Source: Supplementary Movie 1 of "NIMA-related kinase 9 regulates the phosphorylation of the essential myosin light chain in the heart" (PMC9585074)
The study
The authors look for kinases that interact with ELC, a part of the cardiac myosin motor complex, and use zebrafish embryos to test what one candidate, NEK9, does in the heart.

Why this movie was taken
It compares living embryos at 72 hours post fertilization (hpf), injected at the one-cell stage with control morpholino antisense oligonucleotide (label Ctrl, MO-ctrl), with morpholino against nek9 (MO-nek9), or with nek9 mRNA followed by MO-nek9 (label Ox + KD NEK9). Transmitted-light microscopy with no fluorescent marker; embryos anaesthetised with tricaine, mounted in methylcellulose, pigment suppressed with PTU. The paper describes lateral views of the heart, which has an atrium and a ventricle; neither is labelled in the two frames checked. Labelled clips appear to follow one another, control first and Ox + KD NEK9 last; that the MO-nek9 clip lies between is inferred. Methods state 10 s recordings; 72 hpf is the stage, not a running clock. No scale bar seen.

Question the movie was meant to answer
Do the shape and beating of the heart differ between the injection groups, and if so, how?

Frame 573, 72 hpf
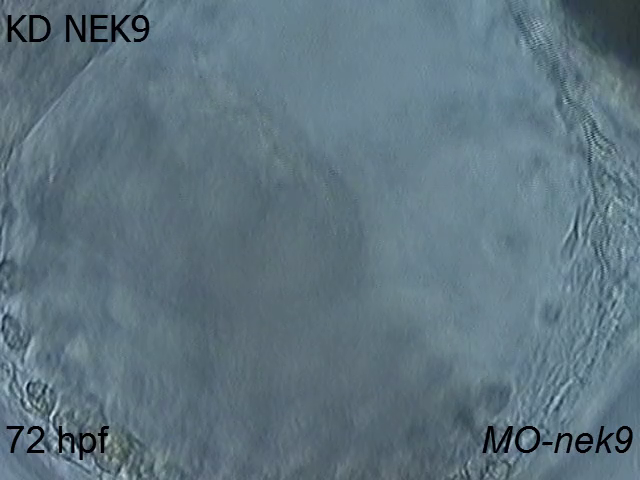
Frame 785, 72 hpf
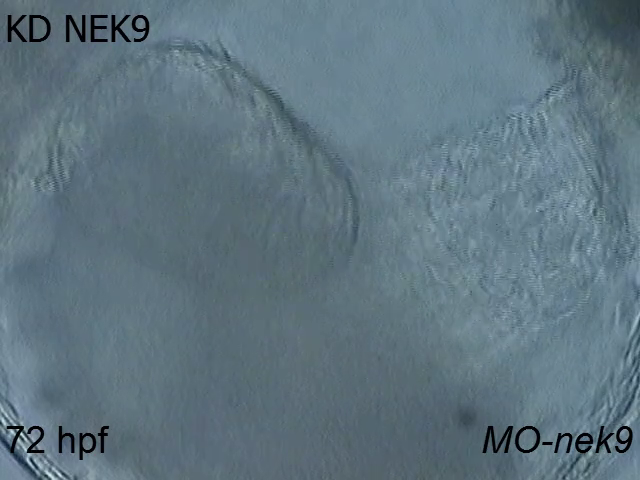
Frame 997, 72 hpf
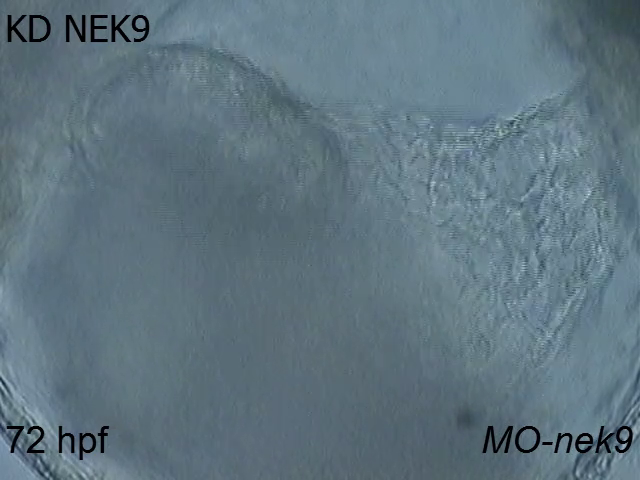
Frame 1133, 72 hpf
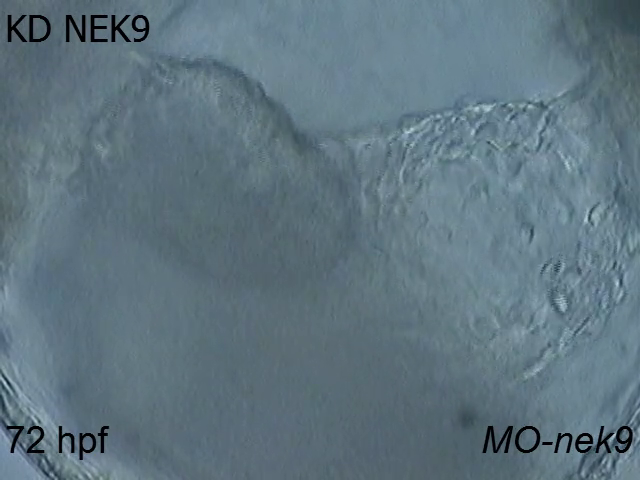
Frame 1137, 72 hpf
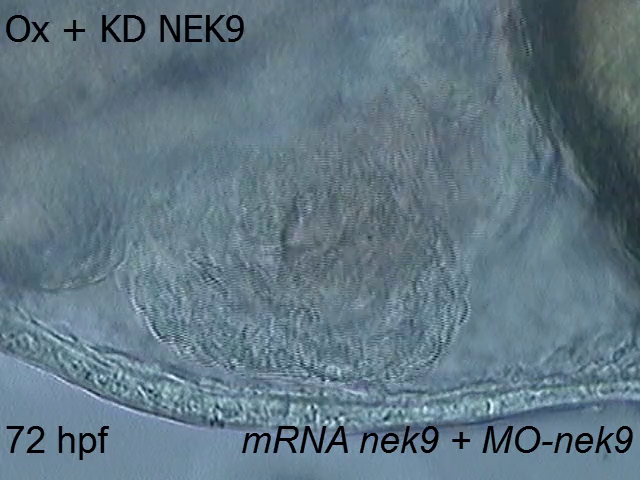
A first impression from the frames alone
Morphant atrium is already refilled while the ventricle is still broad, before the ventricle contracts. Seen: in frames 913, 1009 and 1133 the atrium is wide and sharp while the ventricle is also near its widest. In frame 1105 the ventricle is narrower and in 865 it is small, with the atrium still wide. In frames 997 and 1057 the atrium is crumpled. Folding these onto the noted beat of about 31 frames puts atrial emptying early, atrial refilling next, and ventricular narrowing only afterwards. In the rescued heart the atrium refills while the ventricle narrows. The earlier summary called the morphant simple alternation, which misses this lag. Inference: the atrioventricular delay may be lengthened, or ventricular shortening may start slowly, so NEK9 loss may not spare conduction even though every beat gets through. Known: atrioventricular canal tissue normally delays excitation.

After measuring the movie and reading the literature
Morphant chamber lag real, not clearly a conduction delay
In one nek9-knockdown fish heart the atrium does largely re-expand before the ventricle visibly starts to empty, but this wait was not clearly longer, as a share of the beat, than in the few hearts we could compare, and the ventricle then appears to squeeze unusually slowly.

What could not be tested comes first. Conduction was not measured, there is one morphant, and no rate-matched control shows both chambers. The claims below are about wall motion in one embryo per group.

The order the first reader described is real. In one raw beat the atrium is full and the ventricle smallest at 1024; the atrium is crumpled at 1027-1030; by 1033-1036 the atrium is wide again with the ventricle at its widest; the ventricle then narrows until the next atrial beat. The pattern follows all nine atrial collapses in the kymograph, the last cut short by the clip's end. After folding, the atrial dorsal wall has recovered about two-thirds of its excursion by bins 20-21, while the ventricular edge starts inward at about 22. 'Refilled' is therefore too strong, and one wall is a proxy for area.

Lengthened delay is not supported, but not excluded. From half-filling of the ventricle to the start of narrowing took 0.32 of the beat in the morphant, 0.29 in rescue B and 0.48 in control B. Against this reading, the morphant wait is nearly twice rescue B in frames (9.8 v 5.3), rescue B's interval is wide, and control A gives 0.17 with an unusable interval. Two hearts at similar rates, nek9+/+ and nek9 78del/+, stay broad for about eight frames by eye. The 78del/+ atrial outline also returns while the ventricle is still full of blood, and rescue begins re-expansion with a broad ventricle (1624).

The first reader's alternative, slow ventricular shortening, fares better. Going from 85% to 15% of the excursion takes 0.52 of the beat in the morphant and 0.24 in control B and rescue B. This too has counter-evidence: total half-to-half width equals control B (0.65 v 0.66), control A gives 0.36 with a very wide interval, nek9+/+ narrows over about 0.44 of its beat by eye (morphant full excursion about 0.65), and 78del/+ empties quickly (about 0.28). Edge lines and views differ between clips, and the morphant heart is oedematous and stretched.

The source reports lower fractional shortening in both chambers and lower heart rate; keyword searches of text, supplement and reviewer file found no timing analysis. Zebrafish ventricular wall velocity, slower inward than outward and lowered by tricaine, was described before. The finding is best read as the already reported weak, slow heart seen in time. Chamber traces from many morphants with rate-matched controls would decide whether shortening time is a separate defect.

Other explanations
(1) Lengthened AV conduction (about 15%). For: lag longer in frames than in rescue B, and longer than the unreliable control A estimate. Against: equal in frames to control B; similar plateaus in nek9+/+ and 78del/+; wall motion is not electrical activation. Untested.
(2) View, unlooping or edge-line artefact (about 20%). The morphant heart is stretched with chambers side by side, the dorsal wall may be tugged by the AV canal, and control and rescue chambers overlap. For: rescue also begins atrial re-expansion with the ventricle still broad (1624); in 78del/+ the outline returns early although blood filling follows ventricular emptying. Against: both chambers are clear in the morphant.
(3) Regurgitation into the relaxing atrium (about 4%). Against: ventricle stays on plateau meanwhile. Flow could not be tracked.
(4) Sampling or folding artefact (about 1%). Against: present in successive raw frames and at all nine atrial collapses.

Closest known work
Nearest opened: PMC2291041 (passages): ventricular wall velocities by edge detection in 2-5 day zebrafish; relaxation normally faster than contraction, and tricaine lowers both wall velocities by about 30% before rate falls. Same: slow-in, fast-out ventricular wall motion. Differs: no nek9, no atrial timing. Left as new: only a possible longer shortening time in one nek9 morphant.
PMC9585074 (source, passages): same phenotype; amplitudes and rate, no timing found.
PMC9389736 (opened, passages): sema3fb mutants with disturbed AV border; returned passages gave no AV delay.
PMC8558220 (abstract only): zebrafish AV canal transcriptome with AV-node hallmarks and low-conductance connexins, consistent with a normal delay.
PMC8371477 (abstract only): review of zebrafish conduction disease models.
The NEK9 and conduction search returned no NEK9 heart paper other than the source.

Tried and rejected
The morphant AV-edge step detector jumped between edges and was dropped. Control A and rescue A fits are reported but not relied on. Frame rate unrecoverable, so no milliseconds. Folded control and rescue pictures have phase gaps because periods lie near multiples of the 3-frame sampling; raw frames were used as a check. nek9 78del/500del: chamber edges could not be assigned confidently. LD NEK9 and laz/laz: viewed, not scored. No calls remained to trace the nek9+/+ edge with the same fit; its values are by eye.

